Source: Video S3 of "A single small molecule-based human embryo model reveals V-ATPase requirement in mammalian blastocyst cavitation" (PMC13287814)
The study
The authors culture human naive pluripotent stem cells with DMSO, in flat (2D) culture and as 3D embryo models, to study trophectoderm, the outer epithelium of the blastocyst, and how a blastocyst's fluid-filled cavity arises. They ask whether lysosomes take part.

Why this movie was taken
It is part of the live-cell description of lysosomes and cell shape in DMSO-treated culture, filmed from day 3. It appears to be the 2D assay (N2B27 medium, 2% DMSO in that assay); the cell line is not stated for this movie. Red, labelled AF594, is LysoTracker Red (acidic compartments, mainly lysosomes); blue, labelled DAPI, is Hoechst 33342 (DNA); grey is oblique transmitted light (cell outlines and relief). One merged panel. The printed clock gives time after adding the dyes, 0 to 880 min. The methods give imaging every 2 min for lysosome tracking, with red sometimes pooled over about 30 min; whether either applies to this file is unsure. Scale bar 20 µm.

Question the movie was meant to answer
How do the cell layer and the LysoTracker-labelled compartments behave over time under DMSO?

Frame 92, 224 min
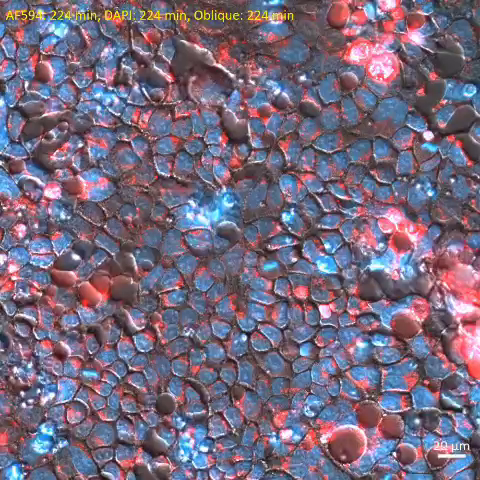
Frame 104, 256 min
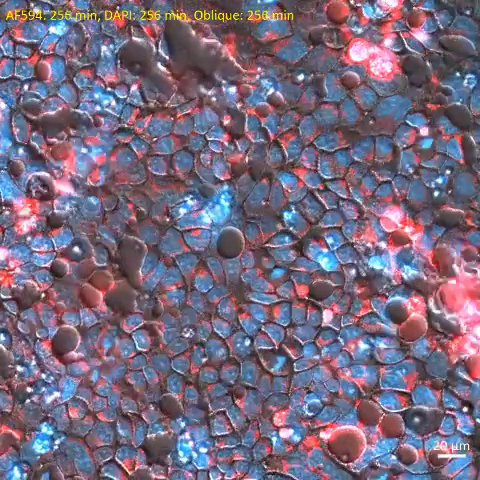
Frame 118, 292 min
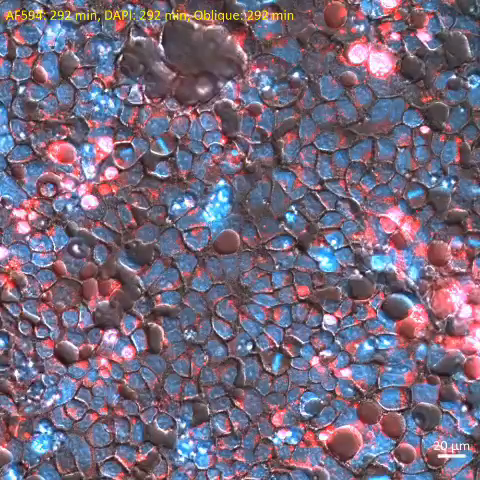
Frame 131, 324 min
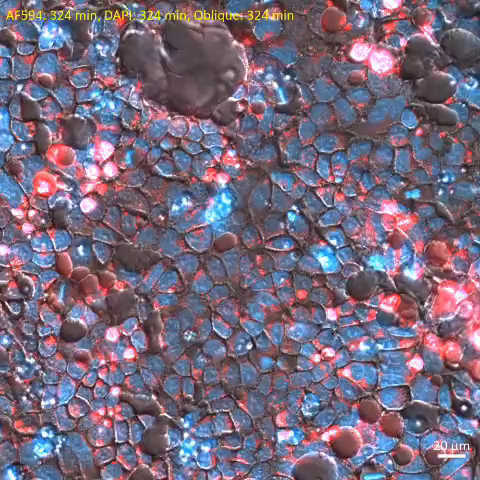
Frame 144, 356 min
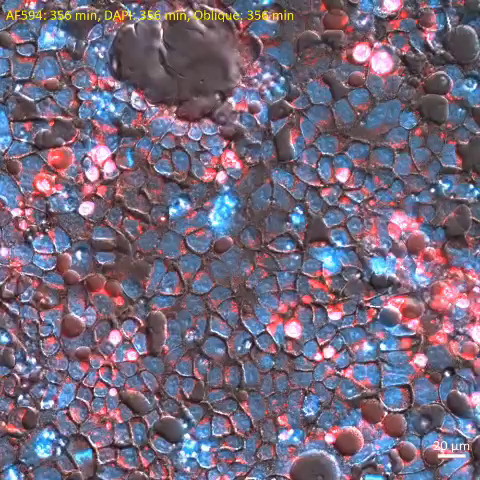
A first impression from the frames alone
The cavity may be an epithelial dome lifted from the dish. Seen: a broad, non-acidic cavity opens at about 212-220 min where cells were packed, expands quickly until about 324 min and then more slowly. Few nuclei are in focus over it, a Hoechst-rich, bright arc forms at its lower border, and radiating folds and nuclei show late. Known: transporting epithelial sheets can pump fluid underneath themselves and form blisters called domes. Inference: the roof may be out of focus and the arc may be the wall seen edge-on. That would indicate polarised transport without central lysosomal supply; an open gap or a lumen between layers fits too.

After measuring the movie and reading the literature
Cell sheet lifts into a fluid-filled dome
In one filmed patch of human embryo-like cells given DMSO, the cell layer appears to lift off the dish over a growing space, making a dome; the paper already shows such structures from the side and calls them trophectoderm cysts.

This cavity's roof, seal and pumping cannot be tested in a single-plane movie, and the paper shows none of these for it. What follows concerns one cavity in one movie.

The first reader saw a large dark cavity open and suggested an epithelial dome: a cell sheet lifted off the dish by fluid pumped underneath. The cavity is real. A slit among packed cells is visible at 196 min, widens from 212 min, merges with a neighbouring gap, grows fast until about 340 min, then slowly. In a fixed region Hoechst excess and texture fall by about half while control regions change little; both partly recover late. Drift is about one pixel. The file repeats frames; true sampling is about 4 min.

Is it a dome? A torn gap should displace its neighbours. Around this one cavity they shifted outward by medians under two pixels while an area over 100 pixels wide emptied. The cells probably left the focal plane, though tracking cannot follow vanished cells and was not validated on a known tear. The paper adds direct evidence for its own cyst: Fig. 1f, under 2% DMSO, shows an empty hole in plan view and a one-cell-thick arch from the side. Video S6, one DMSO field, is mixed: its basolateral plane opens a large space with cells above, but the apical plane darkens too, to 6.0% against 10.0% at the last sample.

Two parts of the reader's description are weaker than stated. The arc hardly gains Hoechst in the measured region, and red there is not below control until late, so 'Hoechst-rich' and specifically 'non-acidic' rest on appearance.

The geometry is already published. The authors call this movie cyst formation and describe detachment from the basal lamina, delamination and fluid-filled cysts, with basal microlumens coalescing under an apical seal; Fig. 4d draws the sheet rising. The nearest other paper opened reports adherent cysts from naive-cell trophectoderm. Such domes are classical in kidney cells.

The step 'without central lysosomal supply' is not supported: absent dye does not show absent need, and the text reports that V-ATPase inhibitors and knockdown reduce cavitation or cysts (Figs. S11 and S12 were not opened). Pump-driven filling is plausible but untested.

What remains is small: late flat nuclei and folds inside the arc, either floor cells or a sinking roof. A z-stack would decide. The dome reading is probably right in geometry, ordinary, and in the source paper.

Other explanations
1. Open gap by retraction or tearing, about 8%. For: few nuclei in focus; spread cells at the edge; S6 apical plane also becomes dark. Against: no outward displacement of neighbours in 1 of 1 cavity tracked; roofed cyst in Fig. 1f.
2. Lumen between two cell layers, about 5%. For: flat nuclei inside the arc late; strands across the dark space in S6. Against: the paper's TEM and holotomography place lumens on the basal side below apical tight junctions. The late nuclei could be floor cells or a sinking roof; this movie cannot tell.
3. Focus change or drift, about 1%. Against: about 1 px drift, neighbours stay in focus, growth is local.
4. Giant intracellular vacuole, below 1%. Against: it spans many cell widths and forms by merging of gaps.

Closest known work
PMC13287814 (source, opened): same system and structure, basolateral cysts with a side view; nothing in the dome reading is left as new except the word.
PMC8189439 (opened): nearest other paper; naive cells made into trophectoderm with PD+A83 form 'multiple cystic structures' in adherent culture, read as functionality of a transporting epithelium. Differs in inducer; no live lysosome movie in the parts read.
PMC10690596 (opened): MDCK domes, fluid pumped apicobasally between monolayer and dish; same geometry, other cell type.
PMC8445475, PMC6912163, PMC10656516 (listings only): lumen coarsening and expansion; not opened.

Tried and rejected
First threshold segmentation gave unstable areas, replaced by a texture plus Hoechst mask, still a lower bound. First optical-flow ring was wrongly centred, repeated. Dark-area measure in S4 rejected as uninformative. Acidity of the lumen from ROI red rejected: not below control until late, and red fades across the field. Arc as a Hoechst gain not supported by ROI means. A search on domes and ouabain gave no closer case.

